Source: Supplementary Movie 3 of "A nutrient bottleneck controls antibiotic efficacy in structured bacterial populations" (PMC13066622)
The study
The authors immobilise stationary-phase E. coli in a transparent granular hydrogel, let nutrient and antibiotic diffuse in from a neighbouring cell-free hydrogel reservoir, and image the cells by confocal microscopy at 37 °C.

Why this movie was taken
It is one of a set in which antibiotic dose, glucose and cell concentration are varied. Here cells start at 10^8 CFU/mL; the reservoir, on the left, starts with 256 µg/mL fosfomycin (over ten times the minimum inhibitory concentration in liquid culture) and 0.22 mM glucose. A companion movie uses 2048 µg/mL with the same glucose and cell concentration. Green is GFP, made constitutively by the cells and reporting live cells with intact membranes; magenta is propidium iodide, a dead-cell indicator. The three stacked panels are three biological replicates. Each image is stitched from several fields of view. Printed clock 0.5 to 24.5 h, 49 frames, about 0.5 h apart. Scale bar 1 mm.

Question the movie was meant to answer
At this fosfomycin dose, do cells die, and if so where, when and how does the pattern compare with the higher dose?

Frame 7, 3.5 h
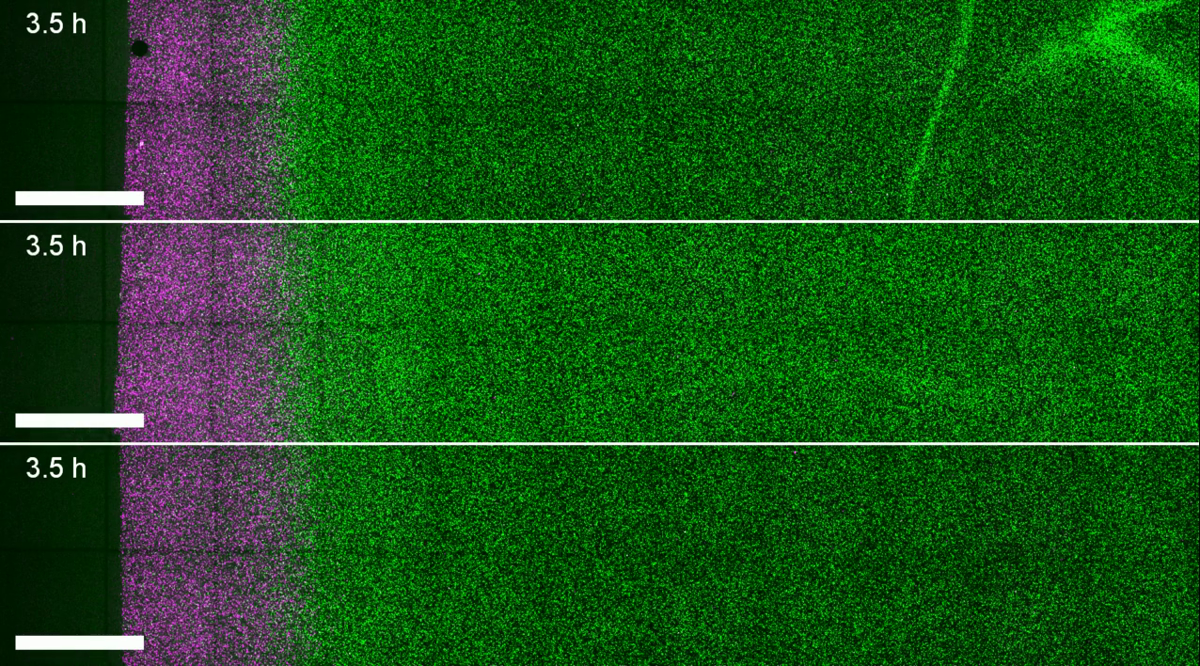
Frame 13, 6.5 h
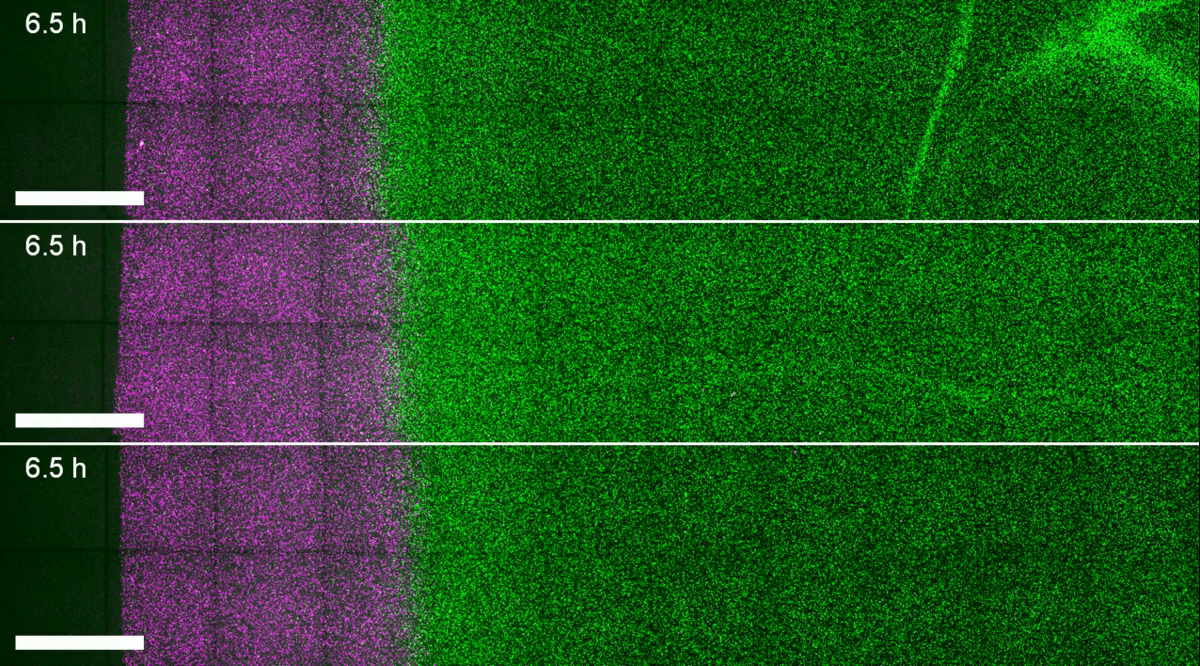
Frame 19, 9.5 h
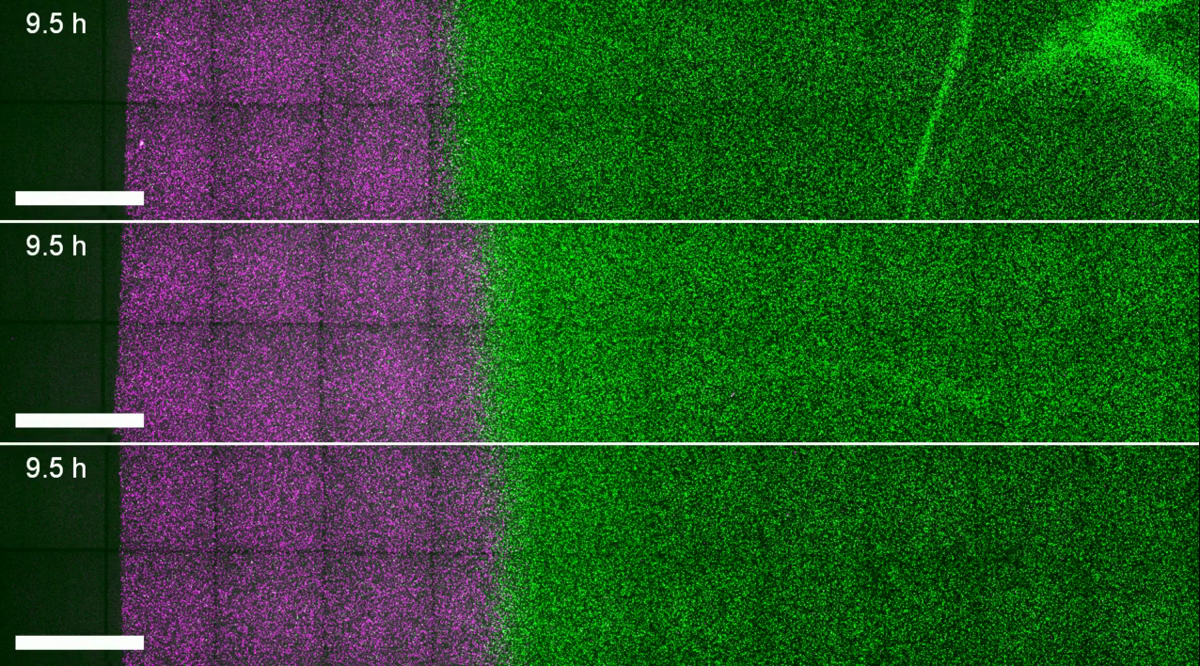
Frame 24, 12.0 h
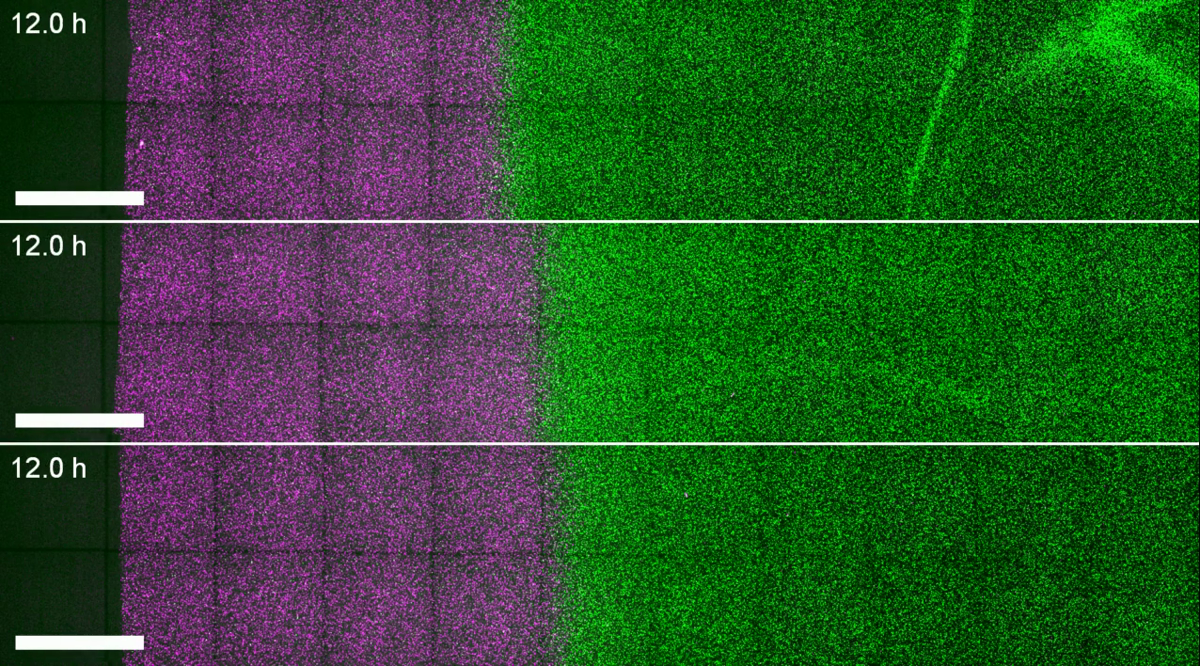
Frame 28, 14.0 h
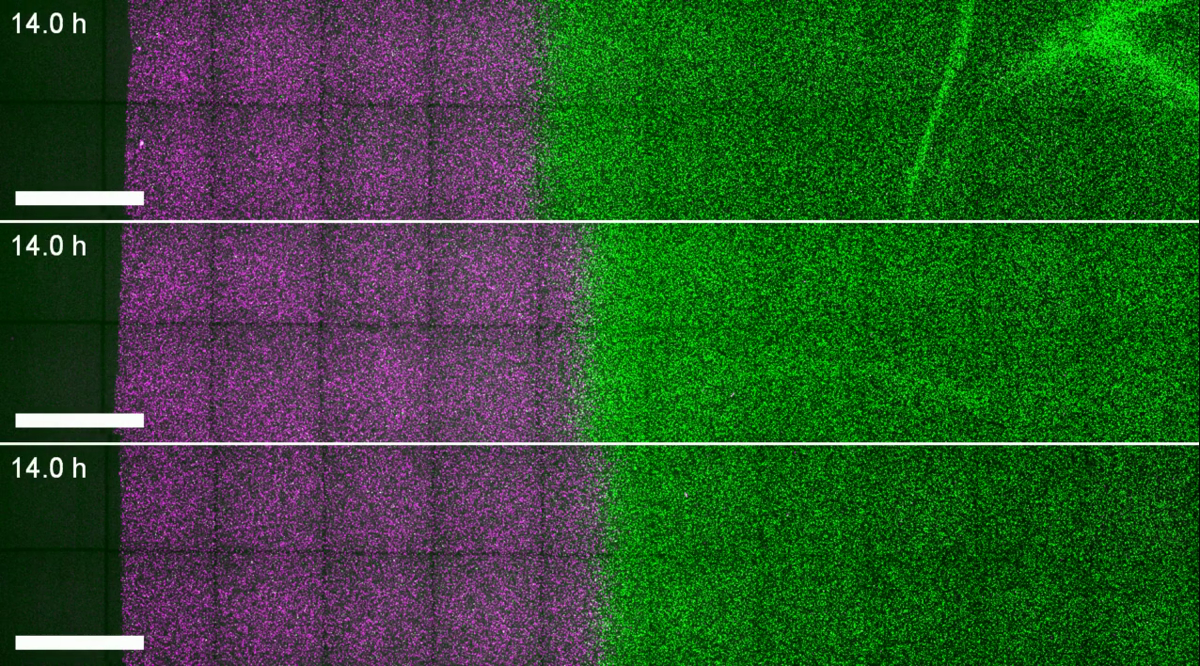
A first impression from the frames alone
Front motion implies a glucose quota per cell of about one cell's worth of growth before lysis. Seen: mean depth is about 2.15 mm at 6.5 h, 3.55 mm at 14 h and 4.9 mm at 24.5 h, close to 1.0 mm times the square root of (hours minus 2), with no late stall. Inference: if cells take all glucose at the front and glucose diffuses at an assumed 3 mm2/h, a moving-boundary estimate with a large reservoir gives about 0.3 mM glucose consumed per gel volume, or about 3 fmol per cell at 10^8 CFU/mL. With ordinary aerobic yield that is roughly the dry mass of one E. coli cell, so cells may need about one mass doubling under MurA block before rupture. The same quota roughly fits the companion movies described in the notes (over 5 mm by 3.5 h with ten times the glucose, about 0.5 mm with ten times the cells). A growth quota would recast killing as a consumed-nutrient budget rather than a drug-exposure time. The estimate depends on assumed diffusivity, yield, reservoir size and true cell number.

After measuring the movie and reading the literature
Sugar needed per cell sets killing-front speed
In four of five movies fitted, the edge of killing advances as if each bacterium must take up roughly 2 to 3 femtomoles of glucose before the antibiotic kills it; the paper already measured such a per-cell threshold in liquid, and the fifth movie breaks the simple rule.

When fosfomycin and glucose diffuse into a gel of starved E. coli, cells die behind a sharp edge. The first reader proposed that the pace of this edge reveals how much glucose each cell must eat before bursting: about one cell's worth of growth.

What speaks against it comes first. A fixed quota predicts that ten times the glucose with ten times the cells leaves the front unchanged. Movie S9 tests this, and 3 of 3 replicates disagree: at most 2.13 mm at 24 h instead of about 4.8, equivalent to 6-9 fmol per cell late and 13-23 early. Low drug, resistant colonies, oxygen and a different imaging depth are confounded there. Glucose and mass gain were never measured in the gel, so the cause is untested.

The motion itself is as described. In 3 of 3 replicates of Movie 3 the depth follows the square root of time after two hours, with exponent 0.50 and no late stall. The exponent is less clean elsewhere: 0.45-0.54 in S2, 0.34-0.38 in S4 and 0.51-0.60 in S5.

A moving-boundary calculation gives 1.75-3.33 fmol glucose per cell in 12 of 12 replicates of S2-S5, despite tenfold changes in glucose or cells. The dense population sits systematically higher, and the value moves with the assumed diffusivity: Movie 3 gives 1.55-1.92 fmol at 1.5 mm2/h and 2.64-3.19 at 3.0. A closed-dish simulation fits these movies separately within 1-7% and jointly within 2-9%.

The budget idea is the paper's own. Its supplement shows lethal glucose in liquid proportional to cell number; my bracket of those dilutions is 2.3-3.7 fmol in 8 of 8 experiments, although the paper's nominal value is about 5.

One mismatch is left unremarked in the text read. In Fig. S7B this same experiment reaches about 4.8 mm while the simulation reaches about 2.7. My copy of the model agrees with theirs and spends 4.2 fmol per cell because dying cells keep eating. Stopping that uptake gives 4.75 mm but the wrong start; halving uptake gives 4.43. Neither is proven.

One doubling is not supported. GFP just ahead of the front rises 1.2- to 1.7-fold in 6 of 6 replicates of S2 and S3, and drug-free cultures at the first lethal glucose grow about 1.5- to 2-fold. Neither measures mass.

Verdict: observation confirmed; a budget per cell is likely in four movies and already in the paper; the doubling and the universality are not established.

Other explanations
1. The paper's full model (growth to 1.5 times, then death at 0.71/h while still eating): same mechanism, different budget. My copy gives 2.79 mm at 24.5 h (base case), matching Fig. 3D and Fig. S7, but measured Movie 3 reaches 4.87 mm; it spends 4.2 fmol per cell. As mechanism about 90%; as a quantitative budget for these fronts about 20%. For S9 it does better than a fixed quota: 2.67 mm predicted, 2.13 measured in two replicates at 24 h, though at 9 h it predicts 1.55 mm against about 0.6 measured at 8.7 h. 2. Uptake stops once cells are sensitised: gives 4.75 mm at 24 h, but 0 mm at 3.5 h against 1.3 measured; halving uptake gives 4.43 mm. Not separable; about 25%. 3. Drug exposure or drug diffusion limits S3: below 5%; eightfold less drug leaves the front inside the replicate spread (Fig. 2A), and ten times the cells slow it about ninefold. 4. One quota in all conditions: below 10%, contradicted by S9. Oxygen shortage, resistant colonies feeding behind the front (visible in S9 and Fig. 5C) and slower death at 64 ug/mL are candidate causes, none tested. S9 also projects the full 3.5 mm gel depth, unlike S2-S5. 5. Threshold or display artefact: below 5% in S2-S4; in S5 replicate 1 a 0.30 threshold changes the quota from 3.33 to 4.05.

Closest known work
Nearest: PMC13066622 (source, opened): same mechanism, liquid threshold per cell and S number; left as new is only the inversion of front motion into a quota, its comparison with the model's 4.2 fmol, and the S9 exception. PMC10333910 (opened by passages): beta-lactam-treated bacteria gain biomass and lyse with a probability set by filament length; single cells, another drug class, no glucose amount. PMC12993851 (opened by passages): fosfomycin-treated E. coli gain OD for almost 1 h before lysis and depend on metabolism; no nutrient budget or space. PMC12919227 (search abstract only): square-root fronts in nutrient-consuming aggregates; growth, not death. Six searches found no front-derived glucose quota; a limited search.

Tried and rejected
Drug limitation (S2 and S3 overlap). Late stall (none). One universal quota (fails in 3 of 3 S9 replicates; S9 replicate 1 shows two layered fronts). Exponent of one-half everywhere (fails in S4 and parts of S2 and S5 with a 2 h delay). Quota equals one doubling (GFP rise 1.2-1.7-fold; liquid OD mostly below twofold). Separating growth from uptake by dying cells using the front alone: not possible. Excluded: one aberrant value (7.96 mm, S5 replicate 1, 11.5 h); S4 above 8.2 mm, where the field ends. The simulation grid is coarse and the uptake rate poorly determined (1.1-4 fmol/h). GFP was measured from display-scaled frames, with no saturated pixels.

